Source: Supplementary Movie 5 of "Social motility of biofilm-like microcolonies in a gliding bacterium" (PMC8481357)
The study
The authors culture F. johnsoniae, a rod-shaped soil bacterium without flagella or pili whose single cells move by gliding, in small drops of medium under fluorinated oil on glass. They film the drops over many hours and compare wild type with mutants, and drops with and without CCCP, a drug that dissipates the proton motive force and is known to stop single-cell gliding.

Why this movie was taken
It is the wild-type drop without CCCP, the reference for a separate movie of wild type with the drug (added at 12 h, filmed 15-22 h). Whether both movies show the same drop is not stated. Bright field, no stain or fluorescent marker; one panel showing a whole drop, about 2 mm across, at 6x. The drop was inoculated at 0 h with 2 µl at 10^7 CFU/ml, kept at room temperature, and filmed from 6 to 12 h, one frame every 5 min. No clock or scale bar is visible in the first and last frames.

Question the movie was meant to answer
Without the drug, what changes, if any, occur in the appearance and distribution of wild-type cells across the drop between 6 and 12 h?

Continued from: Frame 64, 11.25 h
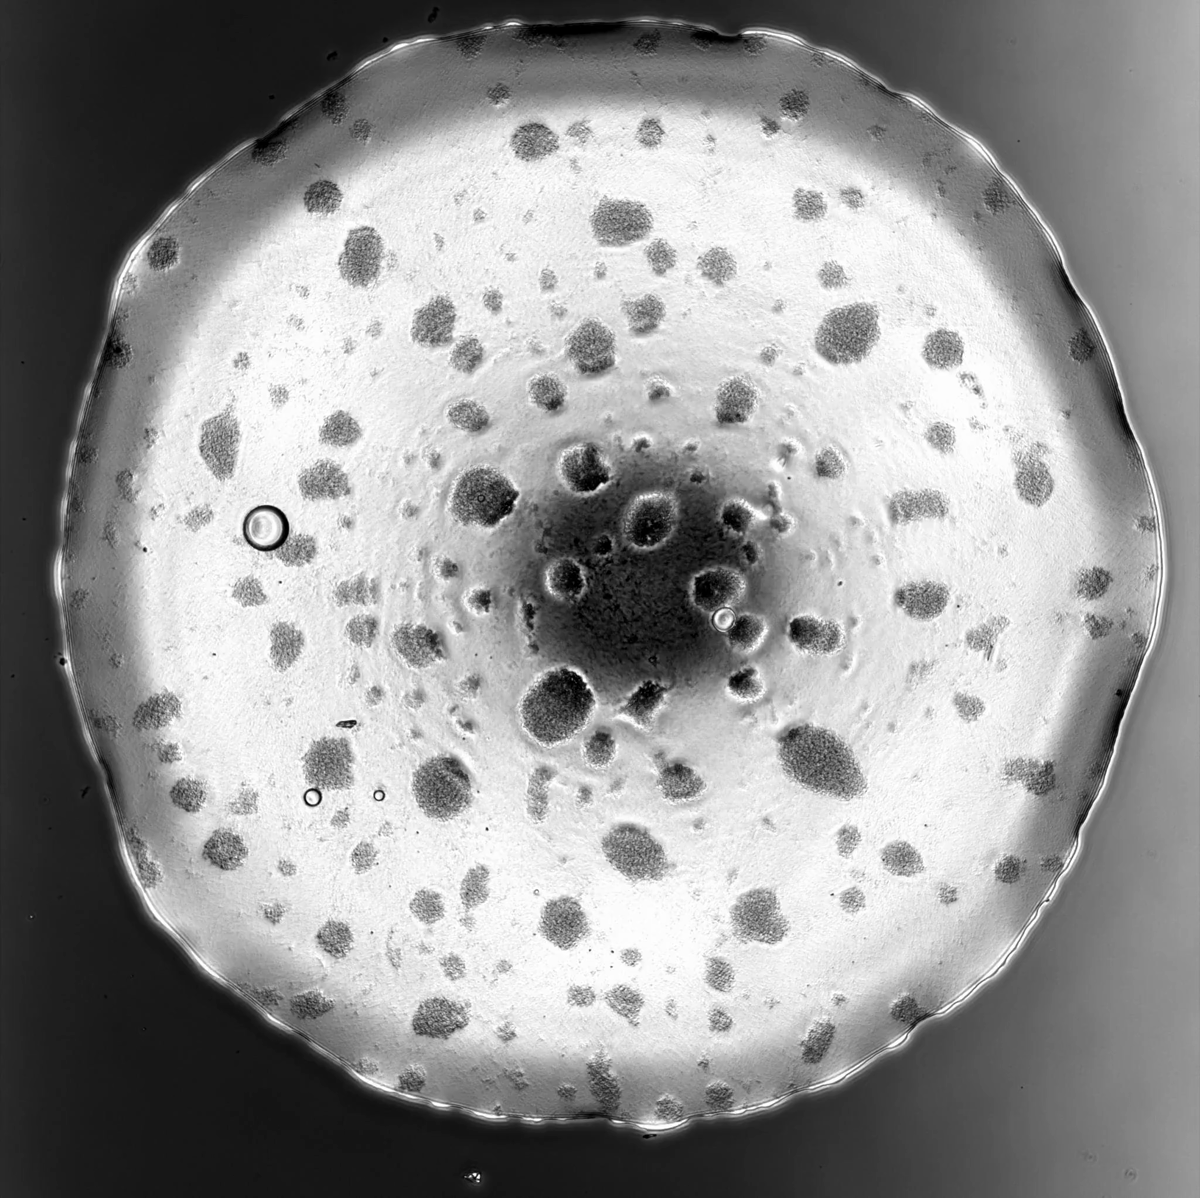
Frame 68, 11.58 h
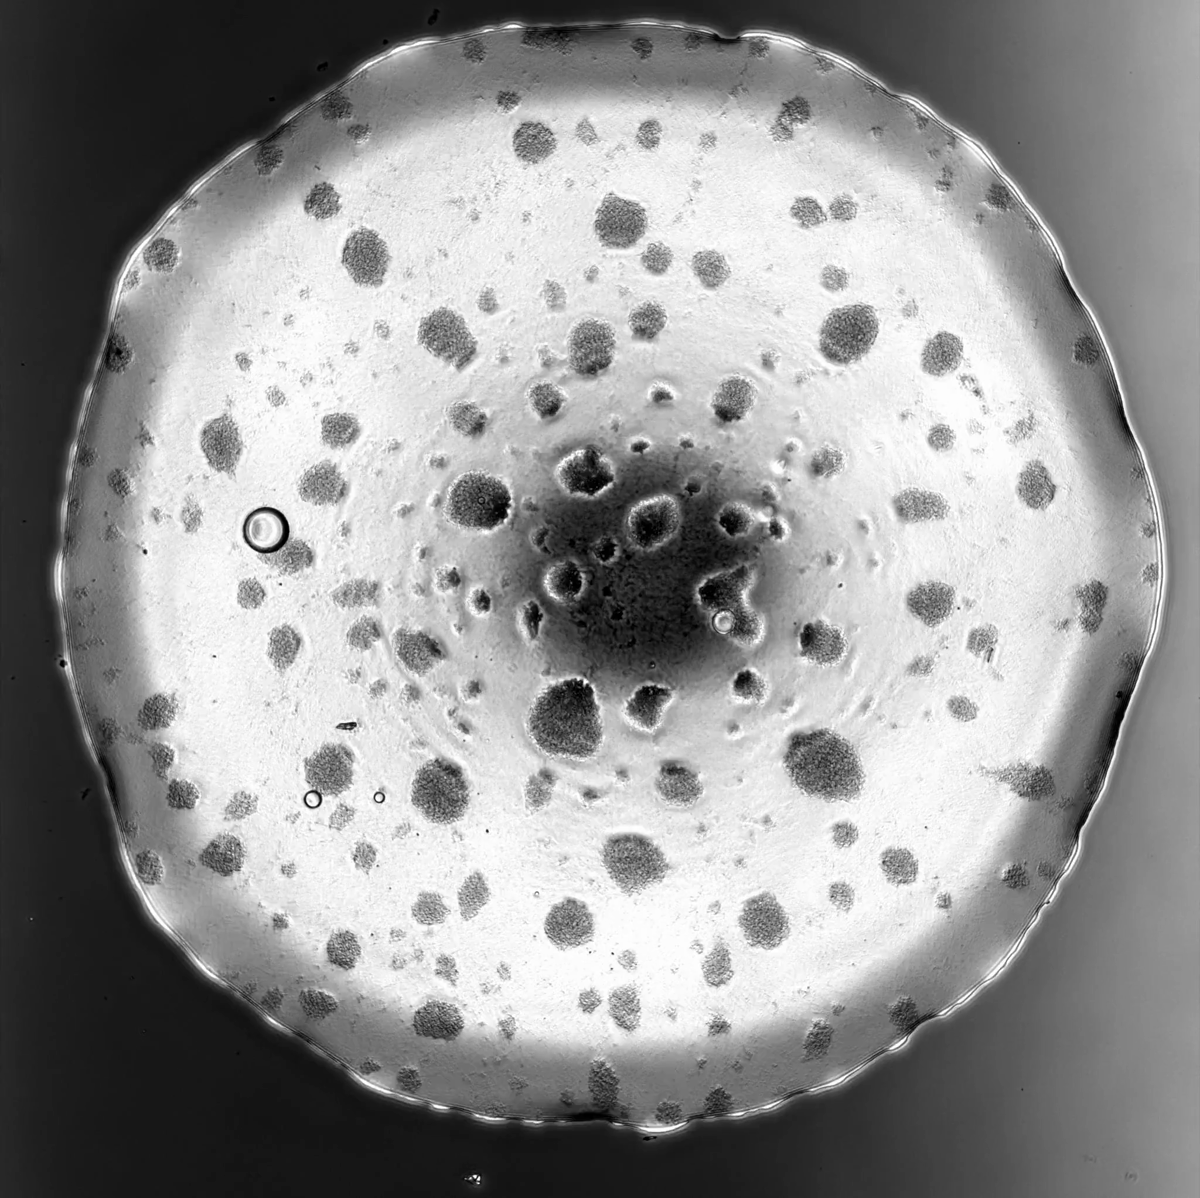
The wild-type cells are now fusing across several parts of the drop, and even one of the two largest clusters quickly takes in a small neighbour. Below and left of the centre, the two are separate at 11.33 h, the small one is a distinct lobe by 11.42 h, and by 11.58 h it has merged into one blunt body. Cells need only move a short way to absorb a small partner, so a large cluster can gain one fast. In the upper left a pair joins by 11.42 h and shortens into an oval. Beside the dark centre, two clusters bridge by 11.50 h and a third, small one joins them by 11.58 h, leaving an angular body.

The pointed oval below and right of the centre, which had hardly shortened, is now clearly rounder, about 170 by 125 µm, so its relaxation was slow rather than arrested. This fits adhesion drawing in cells that probably rearrange by gliding.

Near the lower-right rim, a ragged cluster meets a small loose patch on its inner side at 11.50 h and trails it inward as a tail by 11.58 h, so this tail probably marks a fresh join, though cell movement or local flow could also draw it out. Large clusters remain separate.

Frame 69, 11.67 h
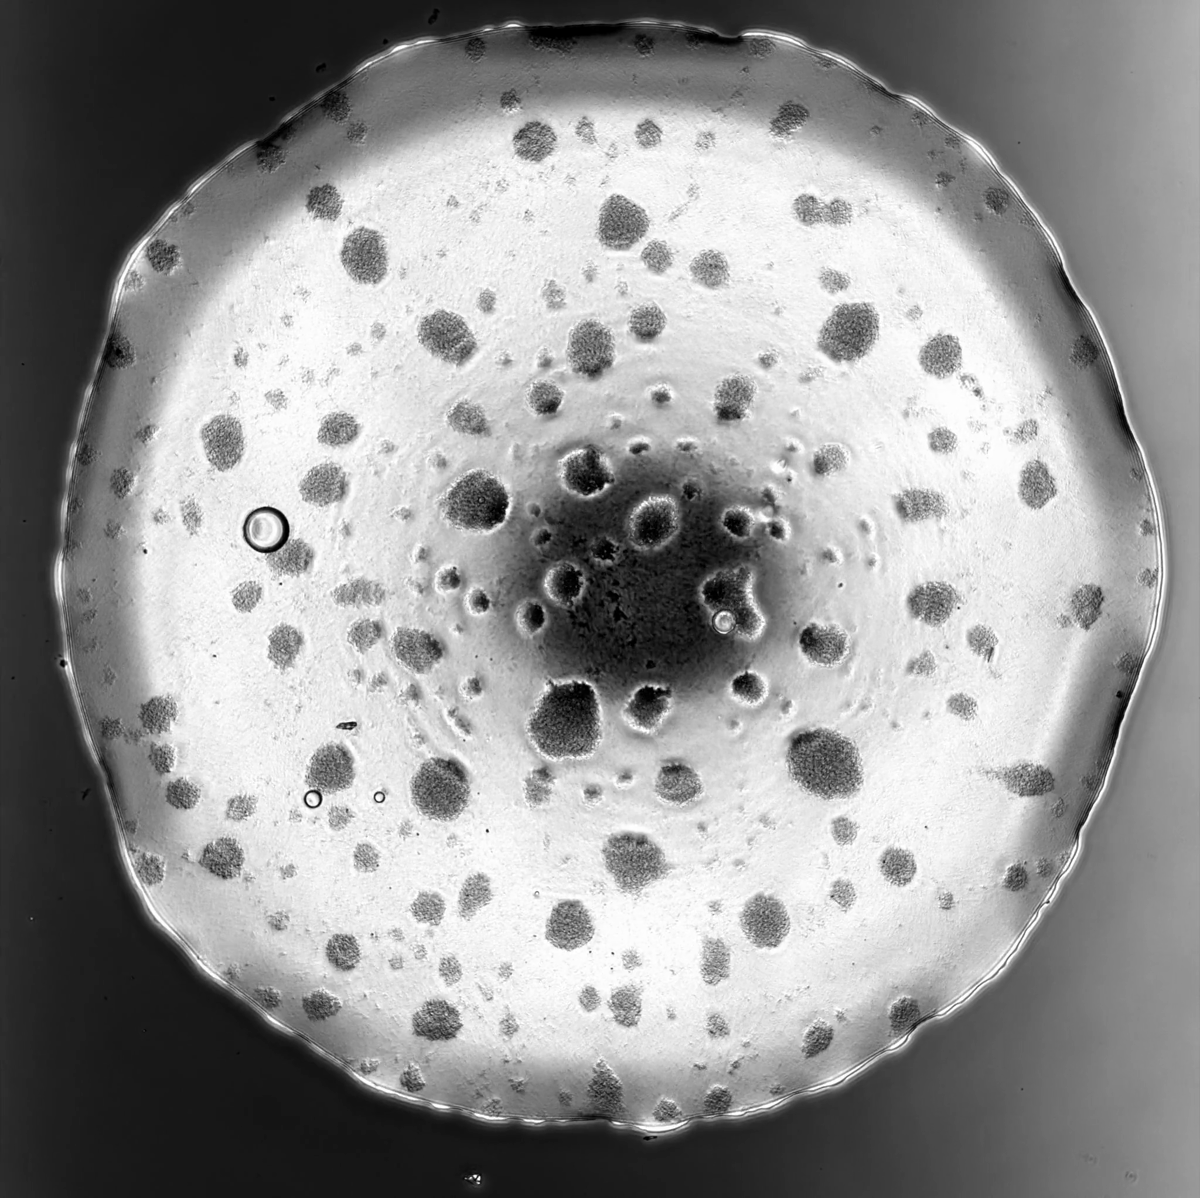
The wild-type cells continue to join neighbouring clusters locally, with small groups closing gaps and compacting within five minutes while the largest bodies hardly change. Toward the upper right, two small clusters that were separate at 11.58 h now touch through a narrow neck but keep their own outlines, so the join has only begun. Nearer that rim, a two-lobed group has become a single oval.

Cells elsewhere draw in loose edges: a ragged cluster near the lower-right rim becomes a compact disc, and a pointed one toward the left side rounds up. Adhesion probably favours these shapes, with gliding letting cells rearrange.

That tendency is still opposed. A teardrop toward the lower rim becomes a blunt block, a cluster at the rim itself sharpens to an inward point, and the tailed cluster near the right rim tightens its body but keeps its thin tail. Cell movement or local flow could cause these deformations. Dispersed grain remains between clusters.

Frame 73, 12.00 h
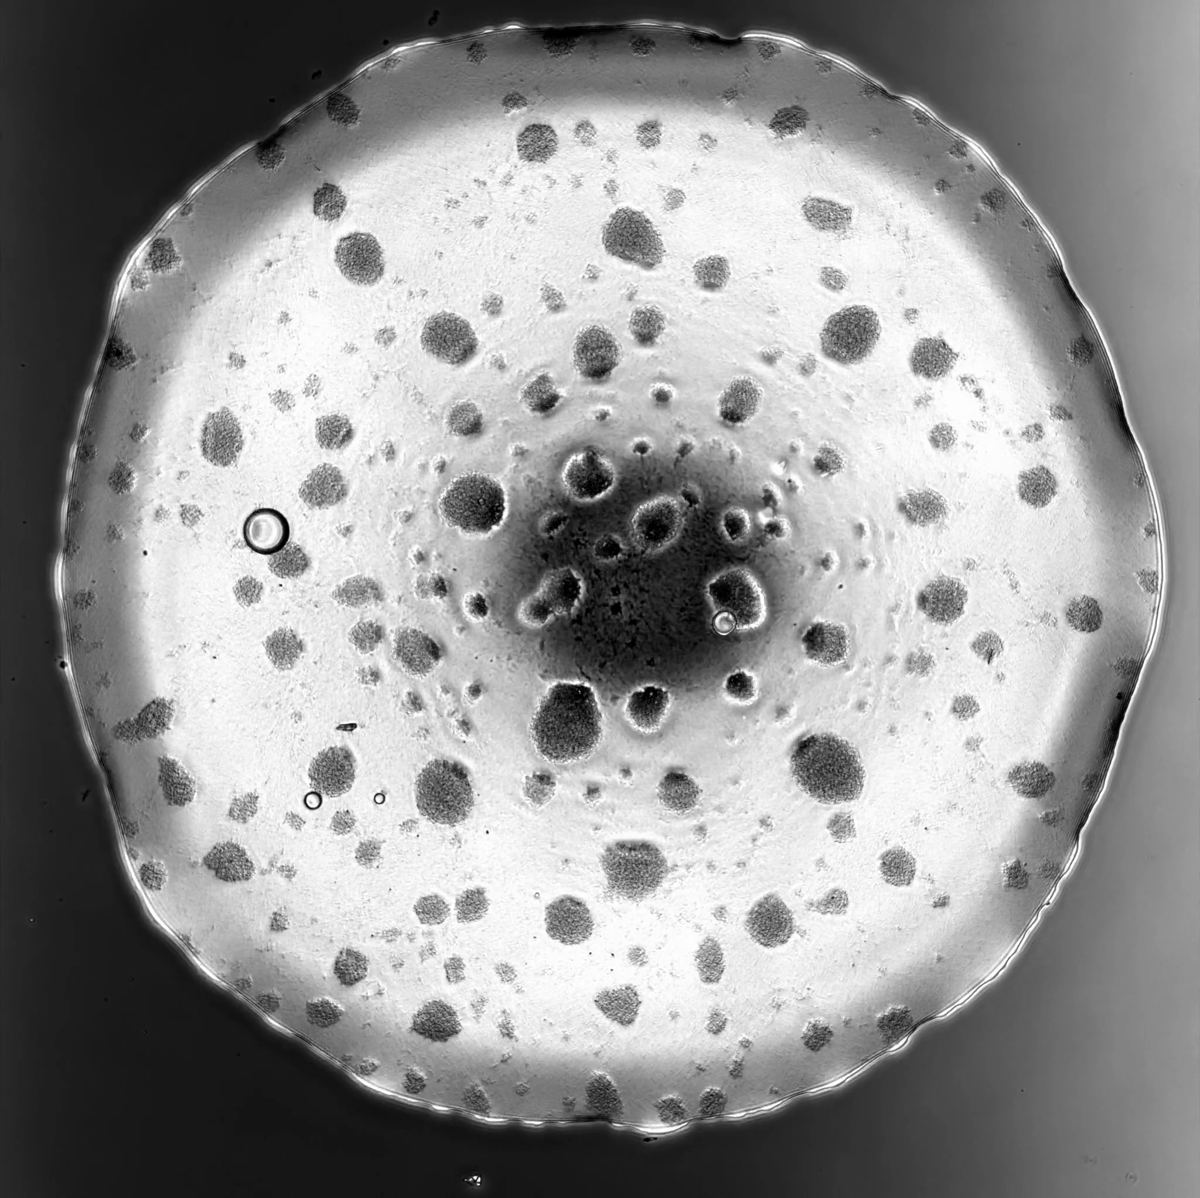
The wild-type cells are still fusing neighbouring clusters as the film ends, and each join relaxes at its own pace. Above the centre, a large cluster takes in the small one beside it by 11.83 h and is a single egg-shaped body by 12.00 h. The upper-right pair that had just touched at 11.67 h also becomes one body. Toward the lower rim, a pair joins by 11.75 h and fills into a wedge, which then hardly rounds. At the dark centre, a lobed body compacts, while two clusters to its left bridge only in the last five minutes. Near the left rim, one cluster bridges to a loose patch beside the rim by 11.83 h and carries it as a blunt tail, and the two clusters just below join by 11.92 h and become one. The cluster near the right rim draws its tail in.

Over six hours, dispersed cells have gathered into many separate, compact clusters, some over 100 µm across, with a few cells or tiny groups between them. Dense clusters cover about 17% of the drop outside the dark centre, little more than at 11 h, so the last hour has rearranged gathered cells more than it has enlarged the clustered area. Adhesion plus gliding fits best, but flow or passive sticking is not excluded. CCCP added after this stage can test whether the remodelling needs the proton motive force, but not whether the first gathering did.

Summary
*F. johnsoniae* rods power gliding with the proton motive force, which (from other work) drives SprB adhesins along the cell surface and also powers their secretion (PMC8986121). Over six hours, a dispersed population became many separate, compact clusters. At 6.00 h cells formed a fine, nearly even grain. Small ragged groups appeared from about 6.3 h, and until about 7.8 h they formed, loosened and reshaped within minutes, too fast for division. Net gathering was already measurable from about 7.3-7.5 h and then accelerated: dense clusters covered about 2% of the drop outside the dark centre at 7.83 h, 5.5% at 8.58 h, 9% at 9.17 h and 17% by 11 h, then hardly more. By 9.17 h clusters were denser, rounder and present close to the rim.

From 9.3 h neighbours also bridged and fused. By 10.08 h joined bodies were contracting, and through 12.00 h small clusters were absorbed while larger bodies slowly rounded. Many tails and horns were small patches being joined, and some such contacts broke again. Growth supplies cells, but recruitment and fusion require rearrangement. Adhesion combined with gliding is the best explanation, although single-cell gliding was not resolved here and flow or passive sticking remains possible.

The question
Without CCCP, wild-type cells changed from a nearly uniform dispersion to many discrete, compact aggregates across the whole drop, some over 100 µm across. They did not collect into one central mass; the central shadow was already there at 6.00 h and is probably optical. The movie answers this clearly: 6.00 h shows dispersed cells, 7.83 h loose clusters, 9.50 h denser clusters reaching the rim, and 11.08 and 12.00 h fewer ragged, more rounded bodies with less grain between them.

It answers the cause only partly, because it is one drug-free drop. Companion movies help. A *gldD* mutant drop forms no clusters through 24 h, but *gldD* belongs to a set of nonmotile mutants that make no biofilm, and biofilm needs type IX secretion more strictly than gliding (PMC8444969), so this does not separate movement from adhesins. The CCCP movie appears to show this same drop, with matching specks, rings and rim. Its remaining clusters barely change and touching ones stay unfused at 15-18 h, whereas a drug-free wild-type drop still remodels at 15-17 h. That supports proton-driven movement in remodelling, but CCCP was added after clustering, so it does not test the first gathering.

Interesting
1. Clusters coalesce like viscous droplets: they bridge, fill the neck and round up. Small partners merge in 5-15 minutes, whereas the large body below and right of the centre shortened from about 235 µm at 10.67 h to 160 µm at 12.00 h and was still oval. The cells may form a cohesive but fluid material. The behaviour is clear; the mechanism is uncertain. Measure relaxation time against size, adding CCCP during fusion.

2. Cohesion seems to switch on gradually: tightening reverses at 7.67-7.83 h but mostly persists after about 9 h, although narrow contacts still broke at 10.75-11.08 h. This could reflect a density threshold, adhesin or matrix production, or falling oxygen. I am moderately sure of the trend. Vary inoculum and oxygen, and follow adhesin and matrix reporters.

3. Clustering led near the centre: at 9.00 h dense clusters covered about 10% of the zone around the dark centre against 7% farther out, and the gap narrowed by 12.00 h. A deeper centre may supply more settling cells, or oxygen may differ. I have low confidence in a cause, because contrast differs between zones. Use fluorescent cells and confocal stacks in flattened and curved drops, which would also show whether clusters sit on glass or oil.

